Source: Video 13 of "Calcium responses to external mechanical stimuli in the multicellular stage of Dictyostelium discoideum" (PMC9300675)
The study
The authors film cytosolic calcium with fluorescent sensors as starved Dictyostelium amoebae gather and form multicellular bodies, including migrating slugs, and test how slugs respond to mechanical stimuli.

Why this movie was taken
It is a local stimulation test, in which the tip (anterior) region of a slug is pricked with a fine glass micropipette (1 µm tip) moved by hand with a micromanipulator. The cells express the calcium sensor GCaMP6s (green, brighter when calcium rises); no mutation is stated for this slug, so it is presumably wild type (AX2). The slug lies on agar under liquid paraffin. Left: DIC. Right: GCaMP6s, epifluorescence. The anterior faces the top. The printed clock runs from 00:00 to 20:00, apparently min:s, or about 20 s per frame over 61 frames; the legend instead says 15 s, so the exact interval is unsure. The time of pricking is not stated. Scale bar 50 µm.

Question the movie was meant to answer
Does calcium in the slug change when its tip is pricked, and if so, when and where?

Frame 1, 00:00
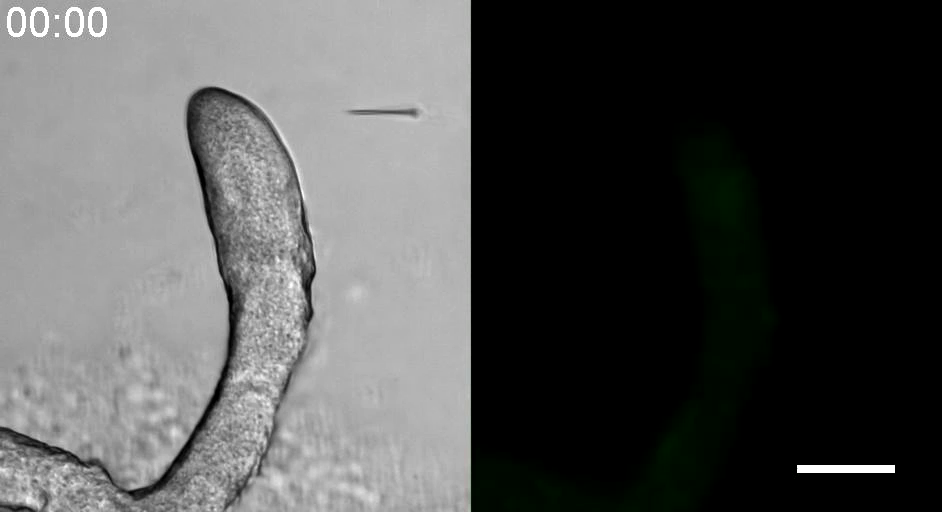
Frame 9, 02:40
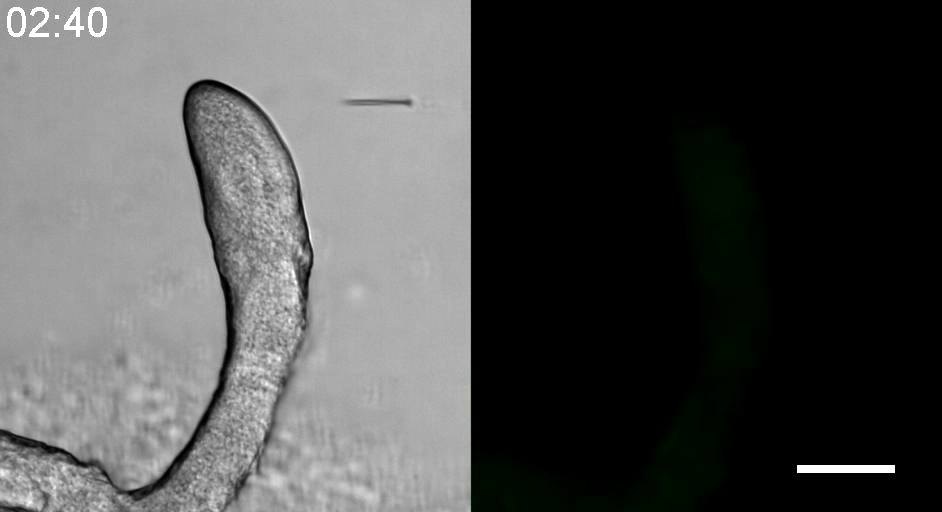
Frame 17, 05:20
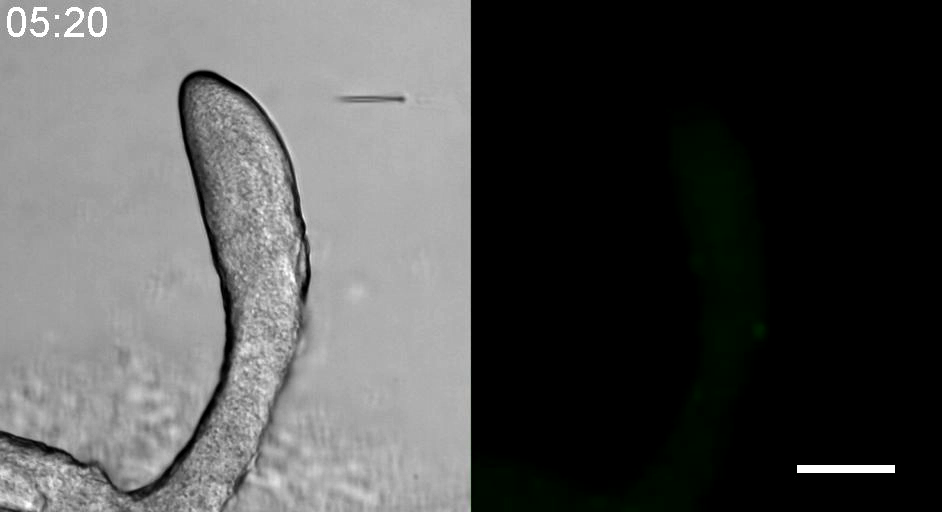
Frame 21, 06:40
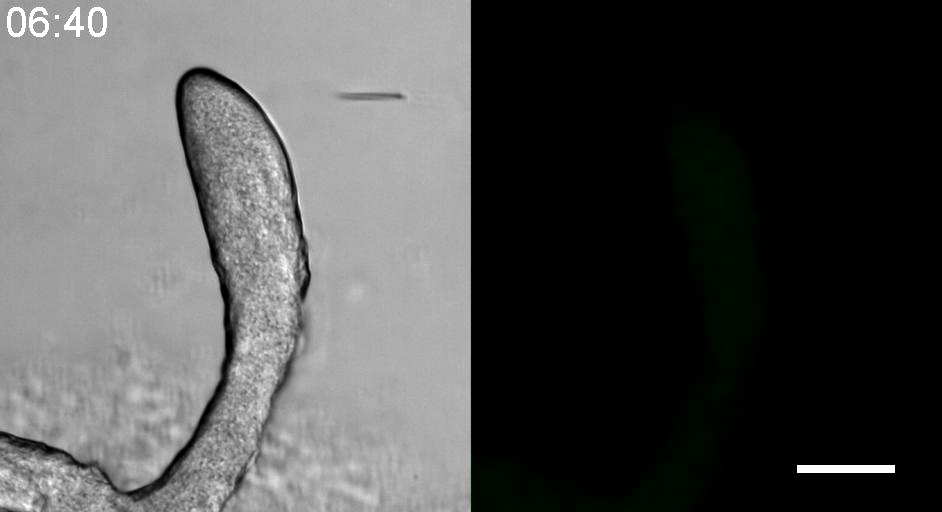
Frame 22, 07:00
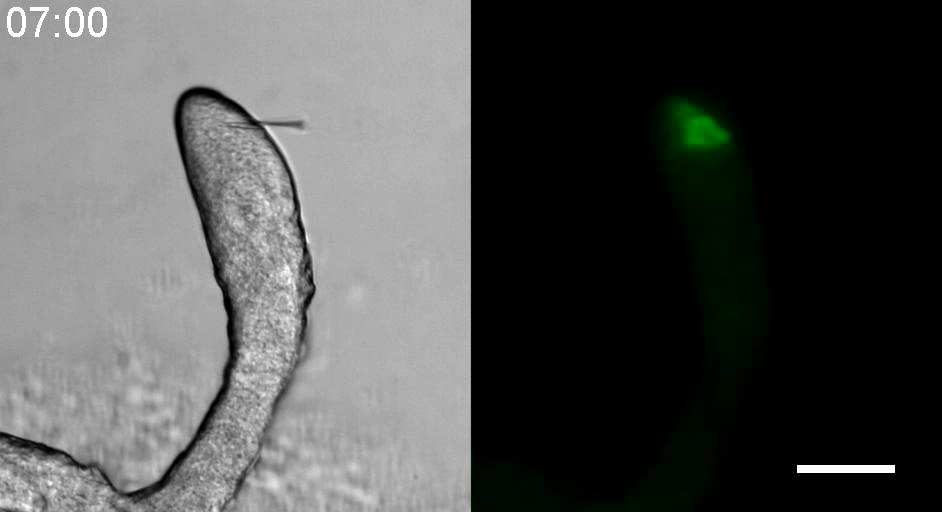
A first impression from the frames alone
The strong wave stops close to a tissue-texture boundary that was visible before the prick. Seen: at 00:00 the DIC texture changes across the slug about 85 to 90 µm behind the apex, and this boundary later becomes oblique. At 08:00 to 08:40 the strong GCaMP6s response ends at about the same distance, with only weak, scattered cells beyond. Tip and tissue advance together, so the boundary should have stayed near that distance. Inference: the wave may stop at a change in cell type or packing, possibly prestalk to prespore, rather than simply fading with distance. Other work cited in the notes reports larger mechanical responses in prestalk than in prespore cells. The slowing before the stop also suits a weakening messenger, and the texture change could be only thickness or focus.

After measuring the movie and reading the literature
Calcium wave fades near a non-cellular texture line
In one pricked slime mould slug the calcium signal fades gradually over tens of micrometres, and the texture line near which it ends slid relative to the cells before the prick, so that line is a poor guide to any cell-type border.

Two tests the border idea needs cannot be run here: no cell-type marker is present, and the slug was pricked once. Everything below is one slug.

Both features exist. At 00:00 the DIC image brightens by about 23 grey levels some 96 µm behind the apex. At 08:00 the calcium signal is down to half its peak at 83 µm, a quarter at 96 µm and a tenth at 115 µm, so coincidence depends on the threshold.

For the first 15 frames the step did not travel with the cells: on the right it stayed within about 3 px while fine texture moved 15 px forward and background debris stood still. It also faded, to 8 grey levels by frame 19. This is not the whole story. From frame 16 to 21 the right step moved forward at least about as fast as the tissue, and at the prick it jumped back with it. The mid-width step jumps between features and gives mixed signs. So the step slid through the tissue early on and followed it later; a lasting border between cell groups should have followed throughout. The assay scheme draws the tip lifted off the agar, so height or contact could make such a step, but that is untested.

The calcium profile leans towards fading with distance. The rise starts to fall near 70 µm, ahead of the step, and at 08:00 one exponential of about 18 µm length fits to 125 µm (R2 0.988), with any best break at 116 µm. Against this, at 08:20 the best break is at 98 µm, where the fall becomes steeper. The front is nearly transverse, whereas the step is slanted by about 17 µm, and a weak rise continues to about 140 µm. The resting signal is nearly flat there.

Of four other movies, none shows a stop at a DIC boundary, and only two test it at all. One posterior prick spread about 33 µm inside the tail; one contact burst faded 200-260 µm behind the tip with a stationary residual edge, which leaves regional responsiveness open.

The source paper reports posterior spread and weaker posterior responses, and Fig. 3c shows the partial extent without measuring it. It states that both prestalk and prespore regions can respond.

Conclusion: most likely a signal weakening with distance near an unreliable DIC landmark. A prestalk or prespore marker and pricks at several distances would decide it.

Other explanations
1. Regional (prestalk/prespore) difference in responsiveness, not marked precisely by the step: about 25%. For: steeper fall beyond 98 µm at frame 26; smaller posterior responses in Fig. 3b,f; stationary residual edge in Movie 10. Against: no marker; single exponential at frame 25; paper says both regions can respond.
2. The DIC step is itself a tissue border that limits the wave: about 10%. For: nearness, the frame 26 break, joint movement in frames 16-21 and at the prick. Against: no movement with cells in frames 1-15, different slant, decline starting near 70 µm, weak signal beyond.
3. Strain decaying from the prick: about 5%. For: jolt of 17 px near the tip and 10 px further back. Against: the rise advances over several frames.
4. Imaging artefact of the calcium edge: below 5%. Resting signal is nearly flat; saturation lies ahead of the fall.

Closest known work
PMC9300675 (source, opened) is nearest: same movie, posterior spread and weaker posterior responses; left over is only the measured decay (about 18 µm length constant, 1 slug), not the border.
PMC6478855 (opened at passages): cAMP waves run from slug tip back through the prespore zone; different messenger, not prick-induced.
PMC5312093 (opened at passages): ATP (via TrpP), adenosine, glutamate and GABA raise calcium in amoebae; candidate messengers only.
Abstract only: PMC3919814, PKD2 in shear-flow sensing; PMC9586480, plant calcium waves by diffusing amino acids.

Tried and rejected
Mask-overlap registration was unstable; replaced by the half-width split. GCaMP edges with NaN peaks were redone. DIC local standard deviation gave no trackable boundary. The averaged step after the prick picks up another feature near 61-66 µm, so sides were judged separately. Half-rise times beyond about 110 µm were erratic, so no slowing is claimed. My earlier statement that the step never travels with the cells was too strong and is narrowed by; the earlier 'no clear break' is limited to frame 25 and the time maximum. Movie 10 distances (23 px scale bar, straight axis) are rough.

